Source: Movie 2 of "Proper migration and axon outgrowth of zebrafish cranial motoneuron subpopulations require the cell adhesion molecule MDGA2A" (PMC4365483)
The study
The authors examine what MDGA2A, an immunoglobulin-superfamily cell adhesion molecule, does in developing zebrafish cranial motoneurons. They lower its level with antisense morpholinos injected at the one- to four-cell stage and image the neurons in living and fixed embryos.

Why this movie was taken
To follow trigeminal motoneurons (nV) and their axons in real time. Embryos are Islet1-GFP transgenic; GFP (shown in grey) marks cranial motoneurons, some cranial sensory neurons and several other cell groups, so not every bright cell need be trigeminal. Left panel: wild-type control. Right panel: MDGA2A morpholino knockdown. Images are deconvolved, drift-corrected maximum projections of digital scanned light sheet stacks. The caption gives the period as 24-36 hours post fertilization and the methods give one stack every 16 min; 20 frames at that interval would not fill 12 h, so exact frame times are unsure. No clock is printed. Scale bar probably 20 µm (from the matching figure).

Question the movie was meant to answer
How do trigeminal motoneurons and their axons behave over this period, and does it differ when MDGA2A is knocked down?

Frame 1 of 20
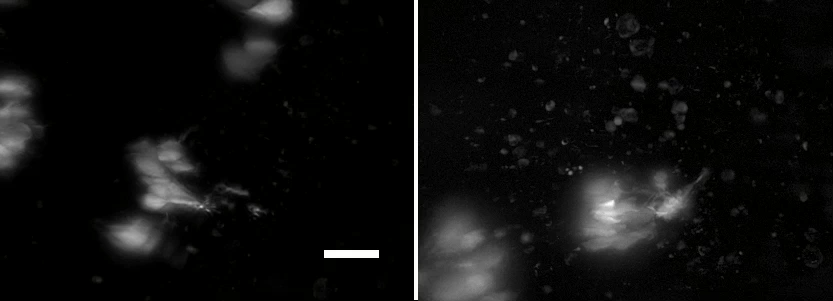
Trigeminal motoneurons are hindbrain neurons that drive the jaw muscles. In zebrafish they are known to arise in rhombomeres 2 and 3, and their cell bodies settle into clusters while their axons grow laterally, converge on an exit point and run out to the first pharyngeal arch. Growth cones steer this path by weighing guidance cues and adhesion to neighbouring cells and axons. MDGA2A, an immunoglobulin-superfamily protein, probably acts at such cell-surface contacts, so its knockdown tests whether cell positioning, axon bundling or outgrowth depends on it.

In the control, outgrowth has already begun: a compact group of Islet1-GFP somata, some drawn out towards the exit side, sends fine processes laterally that end in thin, branched tips, probably growth cones. Separate GFP-positive groups lie nearby, and their identity is uncertain.

In the knockdown embryo the neurons also have processes. Thin strands link a broad soma cluster to a smaller bright group beside it, and one tapered process extends beyond that. This smaller group could be displaced motoneurons, a tangle of axon endings or sensory neurons. MDGA2A loss therefore has not abolished process formation, but differences in embryo orientation and focus make a single-frame comparison unsafe.

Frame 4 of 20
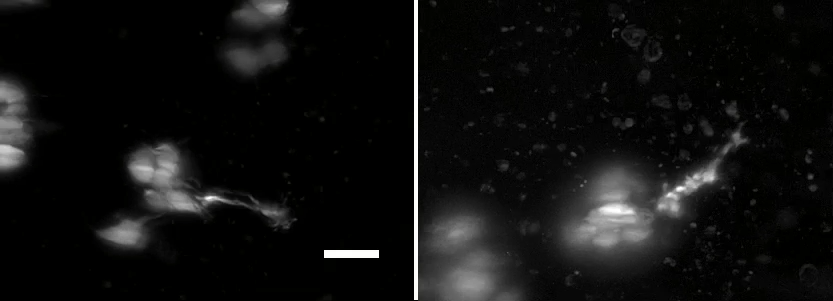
Trigeminal axons in both embryos are advancing and gathering into a nerve. In the control, the broken, branched processes become a nearly continuous bundle of a few strands, and its splayed tip moves roughly 10 µm farther out. Trailing axons are probably following the leaders by axon-axon adhesion, while growth cones at the front keep exploring. The somata meanwhile shift into a rounder cluster, and a neighbouring GFP-positive group now sends a tapered process towards it.

In the knockdown embryo, the smaller bright group stretches step by step into a long tapered tract, whose tip advances roughly 20 µm if the scale is the same. This favours axon material over a compact group of displaced somata, although its lumps could be axonal swellings, growth cones or small migrating cells. The strands linking it to the soma cluster become hard to see; they may have left focus, so detachment is not established. Reduced MDGA2A clearly still permits elongation here, while bundle organisation may differ.

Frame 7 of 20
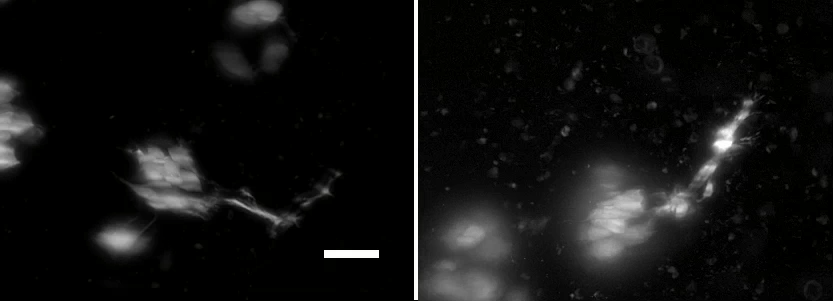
The control axons are turning. Their growth cones stay splayed at one spot at first, then send branches at a steep angle to the original course, and by now a thin, branched bundle runs about 27 µm beyond a sharp elbow. Slowing and spreading before a turn is typical of growth cones sampling a choice point; here it may be the hindbrain exit, though no boundary is visible. Another wild-type embryo from this study makes the same sharp turn, so it is a normal part of the trigeminal route. Behind them, the shaft holds its course while the somata become elongated and crowded in the cluster, perhaps as more neurons join or switch on GFP.

In the knockdown embryo, strands from the soma cluster reappear along the gap, so their earlier disappearance was probably a focus effect. The tract's tip advances more modestly, about 10 µm, while its shaft becomes strikingly beaded, with a tapered body lying alongside and fine side processes distally. These shapes strengthen the possibility that GFP-positive cells lie along the axons, perhaps motoneuron somata leaving the cluster, but swollen or loosely bundled axons remain possible.

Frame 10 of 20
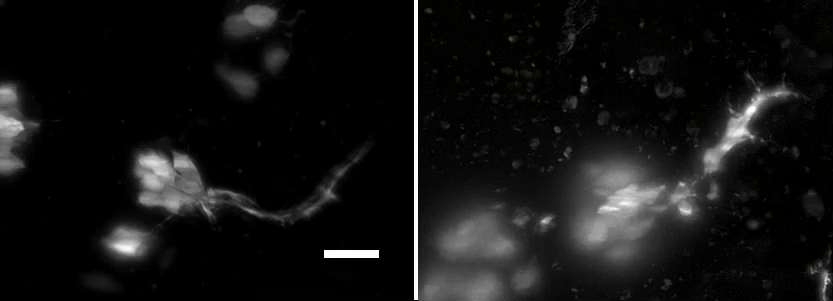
The control axons are consolidating their turn: the sharp elbow relaxes into a smooth curve, probably as follower axons join and tension straightens the shaft. The leading tip advances about 15 µm more and looks narrower than at the turn, as growth cones often do on a permissive path. Short spurs along the shaft suggest side branches or later growth cones. The somata remain clustered, with several strands converging at the exit side.

In the knockdown embryo, the tip advances little at first and spreads filopodia-like processes, then bends and extends in a new direction by this frame. Steering is therefore not lost. Behind it, soma-sized swellings shift outward along the tract, while a rounded body and its tapered neighbour stay near the gap to the main cluster. This adds weight to motoneuron somata straying along their own nerve, perhaps because MDGA2A normally helps retain them, although without a nuclear or boundary marker, thick axon fascicles or other GFP-positive cells remain possible.

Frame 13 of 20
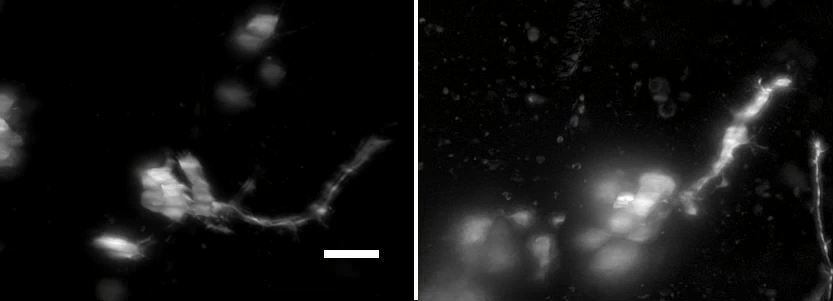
The control axons keep extending, but slowly: their tip gains under 10 µm and broadens again, suggesting the growth cones are sampling their surroundings. Behind them, elongated somata on the exit side separate partly from the main cluster, perhaps as the neurons rearrange, and a short process appears near the base of the nerve, possibly a late axon.

In the knockdown embryo, the trigeminal tip makes almost no net progress, and the bend I read as steering straightens out, so it was not a lasting turn. The pause need not be a defect: in another wild-type embryo from this study the trigeminal tip also stays still for several hours after its turn. Nearer the cluster, the broken strands join into a thin, nearly continuous connection. The cluster's outer edge creeps about 4 µm towards the tract, whereas the largest swelling on the tract, which had been moving outward, now stays put. The case for somata moving outward therefore rests more on the cluster itself. A separate GFP-positive process meanwhile grows about 45 µm past the tract. A wider view of this embryo traces it to the facial nerve (nVII), and wild-type facial axons take the same forward route beside the trigeminal nerve, so its growth is probably normal and the trigeminal pause is not a general arrest.

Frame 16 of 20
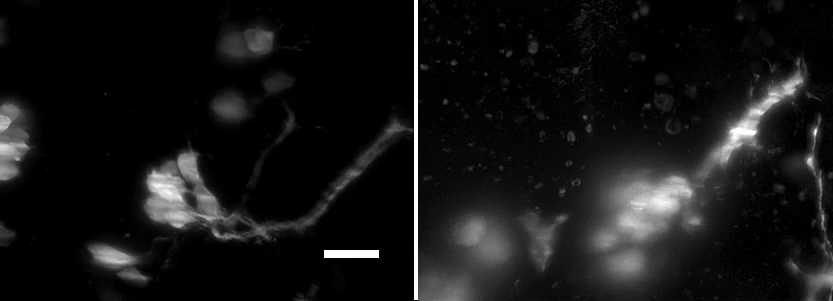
A second group of control axons is now pioneering its own route. The short process at the nerve base lengthens by about 30 µm, mostly in the first two-thirds of the interval, then pauses with a splayed, probably exploratory tip close to a few GFP-positive cells ahead of the cluster. This supports my reading of it as a late axon; it may be the start of a separate nerve branch, or a transient side path, since another wild-type embryo from this study shows no comparable lasting bundle. The first nerve thickens, consistent with followers joining, and straightens, but its tip reaches the edge of view, so its speed can no longer be judged. At the base, the axons spread into looping strands, so bundling there is still being rearranged.

In the knockdown embryo, the nerve tip advances only about 8 µm while extending filopodia. No second branch is visible, but given that other wild-type embryo this is not clearly a defect. The somata draw out towards a thicker tract, keeping outward migration plausible, though blur hides cell boundaries. The facial axon grows close to the trigeminal tip, then its visible end withdraws about 10 µm, perhaps repelled on contact, although projection cannot prove they touched and the thin tip may have left focus.

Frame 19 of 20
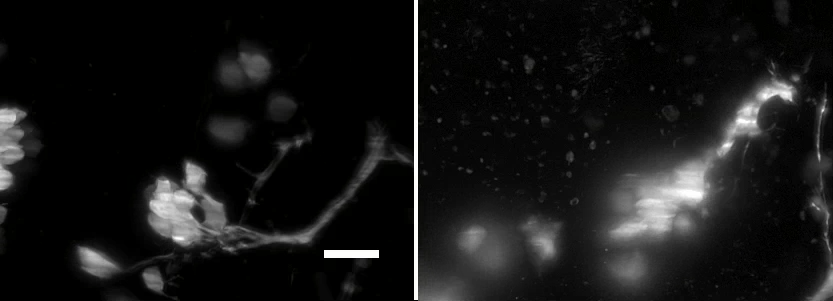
The control axons are now branching: the first nerve, back in view, forks near its end into a splayed upward tip and a side arm, while the second bundle gains a spur and a broad, divided tip. Both tips lie about 10 µm closer in, but nearby GFP-positive cells shift similarly, so tissue movement explains this better than retraction. The second bundle briefly overlaps one of those cells at frame 17, then lies clear of it, perhaps as its growth cone samples the cell surface. The neighbouring GFP-positive cell's process becomes a clear, continuous link to the nerve base. In chick, motor axons of rhombomeres 2 and 3 normally leave through the rhombomere 2 exit (PMC2716342), so this may be a rhombomere 3 axon joining the nerve. A separate thick bundle also grows in from behind, probably the facial nerve, which in another wild-type embryo runs forward beside the trigeminal nerve.

In the knockdown embryo, the outer edge of the broad soma cluster moves about 9 µm along the tract, its fastest advance so far, and narrows the gap. This adds to the case for somata straying outward, though streaking blurs cell edges. The tip curls into a hook without clear advance, yet still bears filopodia, so the growth cones remain exploratory. The facial axon re-extends roughly 10 µm, so its withdrawal was temporary and weak evidence for repulsion.

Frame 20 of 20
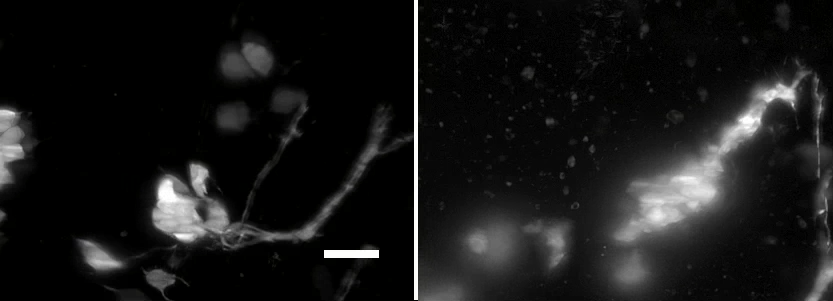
The second control bundle is extending again and tightening: its curved shaft straightens, its broad, divided tip narrows, and it advances about 12 µm, against the 1 to 4 µm shift of nearby cells. Its tip again meets or overlaps the GFP-positive cell ahead in projection, so that cell could be a stepping stone, though contact is unproven. Its spur is gone, so it was probably an exploratory side process. The first nerve keeps its fork while the somata stay clustered. Below, a GFP-positive cell extends several fine processes, perhaps seeking a path.

In the knockdown embryo, soma-like bodies now run almost unbroken from the cluster into the tract, closing the gap. With less streaking, this is the strongest evidence that motoneurons spread along their nerve, though thick fascicles remain possible. The hooked tip opens towards the facial axon, and the two now meet or overlap in projection, weakening repulsion further.

Overall, soma displacement is the main difference: the knockdown cluster has shifted about 24 µm outward since frame 4, against about 9 µm for the neighbouring group, and has become elongated. In chick and mouse spinal cord, motoneuron somata likewise slip out along their axons when semaphorin signals at the exit point are lost (PMC2131750), so reduced MDGA2A could weaken soma retention in a similar way. The slow tip and missing second bundle are weaker evidence, since another wild-type embryo also stalls and lacks a lasting second bundle. Developmental delay and morpholino side effects remain possible.

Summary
Trigeminal motoneurons build a nerve from a clustered nucleus: leading growth cones choose the route and later axons probably follow by adhesion. At 16 min per frame, the movie spans about 5 h. A longer recording of the same knockdown embryo contains these frames one for one, which suggests that the movie covers only the early part of the 24-36 h period.

In the control, axons gather into a bundle, pause and turn sharply by frame 7 (about 1.6 h). They then smooth the turn and thicken into a nerve. A process seen at the nerve base by frame 13 (3.2 h) becomes a second bundle by frame 16 (4 h), and the first nerve is forked by frame 19 (4.8 h). The somata rearrange but stay clustered, drifting with the surrounding cells.

In the knockdown, axons elongate about as fast at first, adding roughly 30 µm by frame 7, then slow while filopodia persist. The tract is beaded and thick. The soma cluster's outer edge moves roughly 27 µm towards it by frame 19, and soma-like bodies almost fill the gap by frame 20 (5.1 h). MDGA2A probably supports soma retention more than outgrowth itself.

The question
The movie answers the question partly. Control motoneurons keep a compact nucleus while their axons bundle, turn and branch (frames 7, 13, 16 and 20). Knockdown axons still grow, but form one irregular tract without a comparable lasting turn. Their somata probably spread along the nerve: from frame 4 to 20 the main cluster moves about 24 µm outward, against about 9 µm for the neighbouring GFP-positive group, and the gap closes (frames 18 to 20). The authors' caption also describes trigeminal neurons migrating along the nerve after knockdown. In the study's other recordings, this cluster keeps moving outward later and a second knockdown embryo shows a similar late spread, while another wild-type cluster stays compact.

The slowing after frame 7 and the missing second bundle are less telling, because that other wild-type embryo also stalls after its turn and shows no comparable lasting bundle. The cause is not shown. Blur may hide thick fascicles among the apparent somata, and no hindbrain boundary is marked. Few embryos, unmatched orientation, possible delay and morpholino side effects limit the conclusion.

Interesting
1. The second control bundle starts near the base of the first but takes another route, and its tip overlaps a GFP-positive cell ahead of the cluster at frames 17 and 20. Its neurons may be a later subset, or this may be an individual variant. The late outgrowth is clear; the identity is a guess. Photoconverting single motoneurons and tracing them to jaw muscles in several embryos would test it.

2. In the control, a neighbouring GFP-positive cell's process appears to join the nerve base by frames 18 to 20. It may be a rhombomere 3 motoneuron using the existing nerve as a guide. Confidence is low to moderate: projection can fake contact, and in another wild-type embryo a small group behind the main cluster sends its process straight outward instead. Sparse labelling with a rhombomere marker, and ablation of the first axons, would test this.

3. In the knockdown, a facial nerve axon grows forward to the trigeminal tip by frames 14 to 15, withdraws, re-extends and overlaps it by frame 20. Wild-type facial axons also run forward beside the trigeminal nerve, so the route is normal, but meeting the tip may not be. If the nerves sense each other, loss of an adhesion molecule could change how they sort. Confidence is low, since contact is unproven. Separate labels for the two nerves, three-dimensional contact analysis and facial axon ablation, in both genotypes, would test it.

